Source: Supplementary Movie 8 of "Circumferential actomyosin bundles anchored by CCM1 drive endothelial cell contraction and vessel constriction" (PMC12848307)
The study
The authors image intersegmental vessels in the trunk of living zebrafish embryos between 2 and 4 days post fertilisation (dpf), and ask how the number, shape and actin cytoskeleton of endothelial cells relate to vessel diameter.

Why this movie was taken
It follows actin and non-muscle myosin II together in one arterial intersegmental vessel at 2 dpf. No treatment or mutation is stated. Endothelial cells carry EGFP-UCHD (actin reporter) and myl9b-mCherry (myosin II light chain reporter). There are three panels of the same vessel segment: left, merge in green and magenta; middle and right, single channels in inverted grey (darker means more signal). The colours are not labelled; by matching the panels, green and the middle panel appear to be actin, magenta and the right panel myosin II. Images are projections of z-stacks, for which the methods describe separating the front and back sides of the vessel. The printed clock runs from 0 to 19 min over 20 frames, about 1 min apart. Scale bar 5 µm.

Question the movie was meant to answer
How are actin and myosin II distributed relative to each other in the vessel wall over time, and how does local vessel width behave meanwhile?

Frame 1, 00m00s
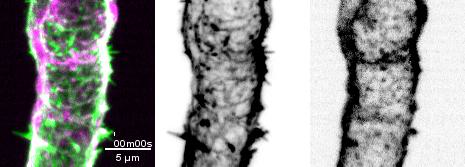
Endothelial cells form the wall of this arterial intersegmental vessel, a thin tube that carries blood between the somites. Each cell's cortex is a meshwork of actin filaments, and non-muscle myosin II can pull on those filaments to generate tension. In other work, perfused intersegmental vessels at 2 dpf carry actin and Myl9b at both the luminal and outer cortex (PMC7603353). Blood pressure pushes the wall outward, so tension running around the circumference would be expected to resist widening. By following EGFP-UCHD and myl9b-mCherry together, the experiment asks whether the two assemble in the same places and whether vessel width changes there.

At the start, the actin cortex contains fine filaments, many running across the vessel axis, along with dense patches. Short actin-rich spikes, probably filopodia, project outward from the wall. Myosin II is speckled over the surface but concentrates in one transverse band in the upper part of the segment, with a fainter band further down. Actin is present at the upper band but is not comparably enriched. The vessel is roughly 10 µm wide well above this band and about 8.5 µm at and just below it, so the band sits where the tube tapers. That fits local constriction, although one frame cannot show contraction. The band could instead mark a cell junction, which is not labelled here. Both reporters look strongest along the side walls, partly because projection stacks the wall edge-on there.

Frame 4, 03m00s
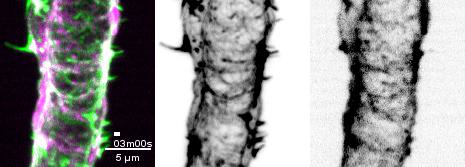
The endothelial cells are rebuilding their cortical actomyosin within minutes. The strong myosin II band breaks into separate clumps by 1 min and is no longer a continuous band by 2 min, while thinner transverse myosin stretches appear further down the segment. This turnover makes a stable cell junction a less likely explanation for the band. The densest of the new lower stretches lies slightly higher at each minute, moving toward the narrow middle; it could be one shifting assembly or a series of short-lived ones.

Actin reorganises too: many dense patches in the upper cortex fade, and by 3 min curved bundles cross the narrower middle region. Several coincide at least partly with new myosin stretches, so myosin is probably assembling on, or gathering, these filaments into contractile bundles oriented to resist circumferential stretch.

Loss of the first band brings no widening where it lay; the vessel just below is about 8 µm wide, slightly narrower than at the start. Other cortical bundles may hold the load, or the wall may respond more slowly.

Filopodia also turn over: a long one grows from the upper wall by 1–2 min, while the long lower one disappears. Myosin is enriched near the new one's base, with little in its shaft.

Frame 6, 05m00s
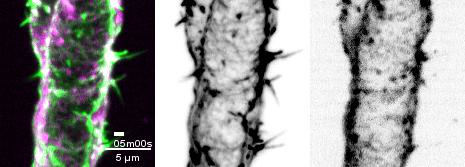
The endothelial cells keep dismantling and rebuilding their circumferential actomyosin. The curved actin bundles of the middle region have thinned or been replaced by 4 min, when myosin II forms oblique stretches across the middle and lower part. By 5 min those stretches have given way to a thin transverse myosin line with a row of clumps just above it. The line lies about 1 µm nearer the upper segment than the stretch seen at 1 min, completing a steady shift that could be gradual gathering or successive replacement. Actin arcs lie beside the clumps, and a dense actin patch meets one end of the line, so the overlap is only partial. Myosin may gather at bundle edges, or the two may peak at different times.

The upper cortex now has finer, more uniform actin and fewer transverse bundles. The new assemblies sit at the narrow middle, still about 8 µm wide, so rapid turnover is not producing equally rapid width changes.

A branching actin seam runs near one side wall with little matching myosin, and a straighter lengthwise line has sharpened near the other. Both are possibly junctions: in a companion movie of an arterial vessel, a similar lengthwise actin line is labelled a self-seam junction. The long upper filopodium retracts while those on the opposite wall lengthen, again with little myosin in their shafts.

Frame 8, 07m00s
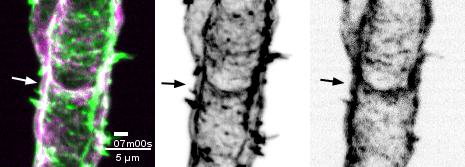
The endothelial cells are now assembling their most complete circumferential actomyosin band so far, at the narrow middle of the vessel. By 6 min myosin II forms a broad, curved band at the level of the earlier thin line, while actin there is still a thin, uneven arc. By 7 min both reporters are dense and largely coincide, a much closer match than at 5 min. The band spans between the two lengthwise actin lines just inside the side walls, so it may attach there, although the projection shows only this face of the tube. Myosin may help gather and align filaments into the band, though minute-spaced frames cannot settle the order.

The cortex just above the band looks depleted of both proteins, so the band may be drawing in neighbouring cortex. Its sharp upper edge could also be a cell border. Higher up, finer transverse stretches of actin and myosin appear, so the reorganisation extends beyond one site.

The band fits circumferential tension, but the vessel there is still about 8 µm wide, so active narrowing is not yet evident. Meanwhile several filopodia shorten or disappear.

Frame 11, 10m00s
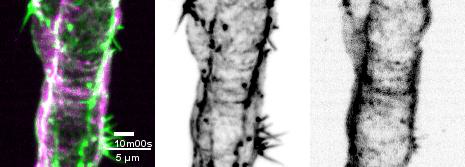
The endothelial cells finish compacting their circumferential actomyosin band, take it apart, and replace it with several parallel bundles, and the vessel narrows slightly as they do so. By 8 min myosin II has tightened into a thin, continuous arc matched by an equally sharp actin arc, as expected if motors pull filaments together. Other actin arcs with much weaker myosin lie above and below it.

By 9 min the arc is gone, leaving myosin in diffuse patches around a smaller depleted area. By 10 min a ladder of transverse myosin stretches fills this zone, the strongest at the level of the former arc. Actin lines run among them, but the sharpest lies about 1 µm below the strongest myosin line, so the overlap is again partial.

Between 7 and 10 min the vessel narrows from about 8.0 to 7.7 µm at the band, from 8.3 to 7.7 µm just above it, and from 9.4 to 8.7 µm further up. This follows band compaction, so contraction could contribute. The segment below also narrows by about 0.3 µm, so wider cortical tension, a fall in blood pressure or rotation of a non-round tube could explain part of it. The narrowing continues after the arc has gone, so no single bundle accounts for it.

Filopodia lengthen in a cluster on the lower wall, with little myosin in their shafts.

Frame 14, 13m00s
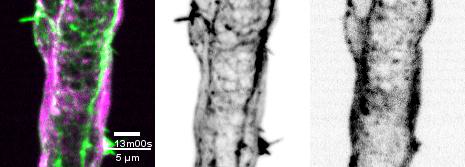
The endothelial cells lose their ladder of circumferential bundles and return to a loose cortical meshwork, while the vessel stays in its narrowed state. At 11 min myosin II is gathered into a few strong, slightly oblique stretches lower in the ladder, with short actin arcs among them. By 12 min these blur into a broad patch with only faint actin arcs, and by 13 min myosin is mostly speckled, densest near one side wall, over a fine actin mesh. Bundles probably come apart as myosin filaments disassemble or lose alignment. The patch's upper edge lies at the level of the 7–8 min band, so this site keeps collecting myosin; it may be a fixed border or a place where cortical tension concentrates.

The middle holds at about 7.6–7.7 µm as the ladder blurs, so its calibre does not depend on a sharp band at each moment. Higher up, a small notch in one side wall smooths out, but the vessel there does not widen, so this is not a sign of relaxation.

Coarse curved actin strands appear in the wider upper cortex without matching myosin bands. The long actin seam persists through this turnover, strengthening the junction interpretation, while the line near the opposite wall becomes fainter and dotted. The lower filopodia mostly shorten, leaving a dense actin base with a myosin spot.

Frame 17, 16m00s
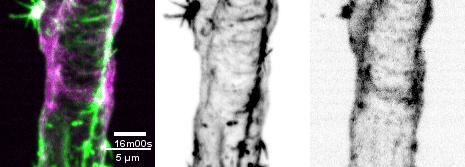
The endothelial cells rebuild circumferential actomyosin, but in a more regular pattern that stops abruptly partway down the vessel. At 14 min two faint transverse myosin II stretches cross the middle; they blur by 15 min. By 16 min a myosin band spans the middle, again at the level of the 7–8 min band, and fine, roughly parallel actin bundles with fainter myosin arcs line the cortex above it, probably mesh realigning around the circumference.

Below the band, myosin drops sharply, including along both side walls, while actin forms lengthwise strands and dense spots. Together with the band's return to one level, this keeps a cell border possible, although local myosin loss would look similar.

Actin thickens into a wedge on the long seam at 15 min, and by 16 min the band ends there in a spot rich in both proteins, which would fit anchorage at a junction.

The middle regains a little width, from about 7.7 µm at 13 min to about 8 µm at 15–16 min, so this band forms without narrowing the vessel. The upper segment stays narrow and loses a few tenths of a micron at most, which wall movement could explain. An upper filopodial cluster spreads from a base containing myosin.

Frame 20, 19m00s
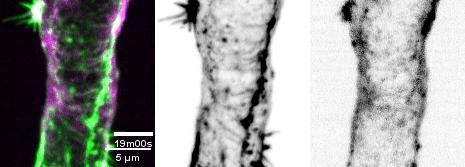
The endothelial cells dissolve their regular circumferential array and rebuild only part of it. By 17 min the myosin II band loosens into uneven arcs; at 18 min a single curved myosin stretch lies roughly 2 µm further down, joined by an actin arc that meets the thickened end of the long seam. This again fits anchorage at a junction. By 19 min that stretch has spread into oblique speckles, and actin strands fan obliquely below it. Both reporters have dimmed by more than a third since the start, probably by bleaching, so faint late bundles could be underestimated.

In the cortex above, dense actin puncta with little matching myosin appear by 18 min. They might be local actin assembly or remnants of collapsed bundles. A few actin arcs remain attached to the seam, whose outline turns jagged, perhaps from uneven pulling.

Myosin's lower limit shifts and softens, which argues against a fixed cell border there, although the cortex below stays myosin-poor.

The middle is about 8 µm wide, close to its starting width, while the upper segment remains narrower than at the start. Over the whole movie, actomyosin repeatedly assembles around the circumference, and only the 7–12 min episode coincides with a slight narrowing, which also reaches beyond the band. This is consistent with bundles helping to hold or trim calibre but does not prove it.

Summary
Endothelial cells form this arterial vessel's wall, and their actin cortex, with myosin II, can generate tension around the circumference to resist blood pressure. Over 19 minutes the cells repeatedly built and dismantled circumferential actomyosin, with most assemblies lasting one to three minutes. A myosin-rich band present at 0 min broke up by 2 min. Short-lived arcs and clumps followed, shifting toward the narrow middle by 5 min. There a band formed at 6–7 min, with actin and myosin largely coinciding, compacted at 8 min and was gone by 9 min. A ladder of parallel bundles replaced it at 10 min and became a loose mesh by 13 min. A regular array returned at 16 min, loosened at 17 min, and was only partly rebuilt by 19 min. Filopodia extended and retracted throughout. The middle was about 8 µm wide, narrowed to about 7.6–7.7 µm at 10–12 min, and returned to about 8 µm. The wider upper segment narrowed by about 0.7 µm between 7 and 10 min and did not recover. Tension is probably shared among successive bundles and the rest of the cortex.

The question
The movie answers this partly. Actin and myosin II both form transverse assemblies, and their overlap varies with time: partial at 5 min, closest at 7–8 min, and offset by about 1 µm between the sharpest lines at 10 min. Some myosin bands have little matching actin enrichment (0 min), and some actin strands lack matching myosin (13 min). Width does change slightly. From 7 to 10–12 min it falls by about 0.3 µm at the band and 0.6 µm just above it, after the band forms and compacts. But the narrowing extends above and below the band, continues once the arc has gone, and does not recur when a band forms at 16 min. Contraction is therefore plausible, with pressure changes or vessel rotation as alternatives. Tension was not measured or perturbed, and one vessel cannot establish that actomyosin sets calibre.

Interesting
First, the 7–8 min band spans between two lengthwise actin lines. One persists while bundles turn over, and arcs meet it at 16 and 18 min. It may be a cell junction anchoring circumferential tension; a similar line in a companion arterial-vessel movie is labelled a self-seam junction. I am moderately confident that it is a junction and less so that it bears load. A VE-cadherin reporter, with laser cuts of attached arcs, would test both.

Second, myosin returns to nearly the same level of the middle at 5–8, 10 and 16 min, and cortex just above it is depleted at 7 min and partly refilled by 10 min. The site may be a border or a place where tension concentrates, with contraction drawing in neighbouring cortex or local disassembly clearing it. I am confident of the recurrence and not of its cause. Imaging every few seconds with flow tracking and a junction marker, and acute myosin or ROCK inhibition, would separate these.

Third, filopodia often arise from bases containing myosin, with little in their shafts (3, 13, 16 min). Myosin may brace the base or aid retraction, though thick cortex seen edge-on could mimic enrichment. I am fairly sure of the pattern, not its role. Single-plane imaging with a membrane marker and local myosin inhibition would test it.

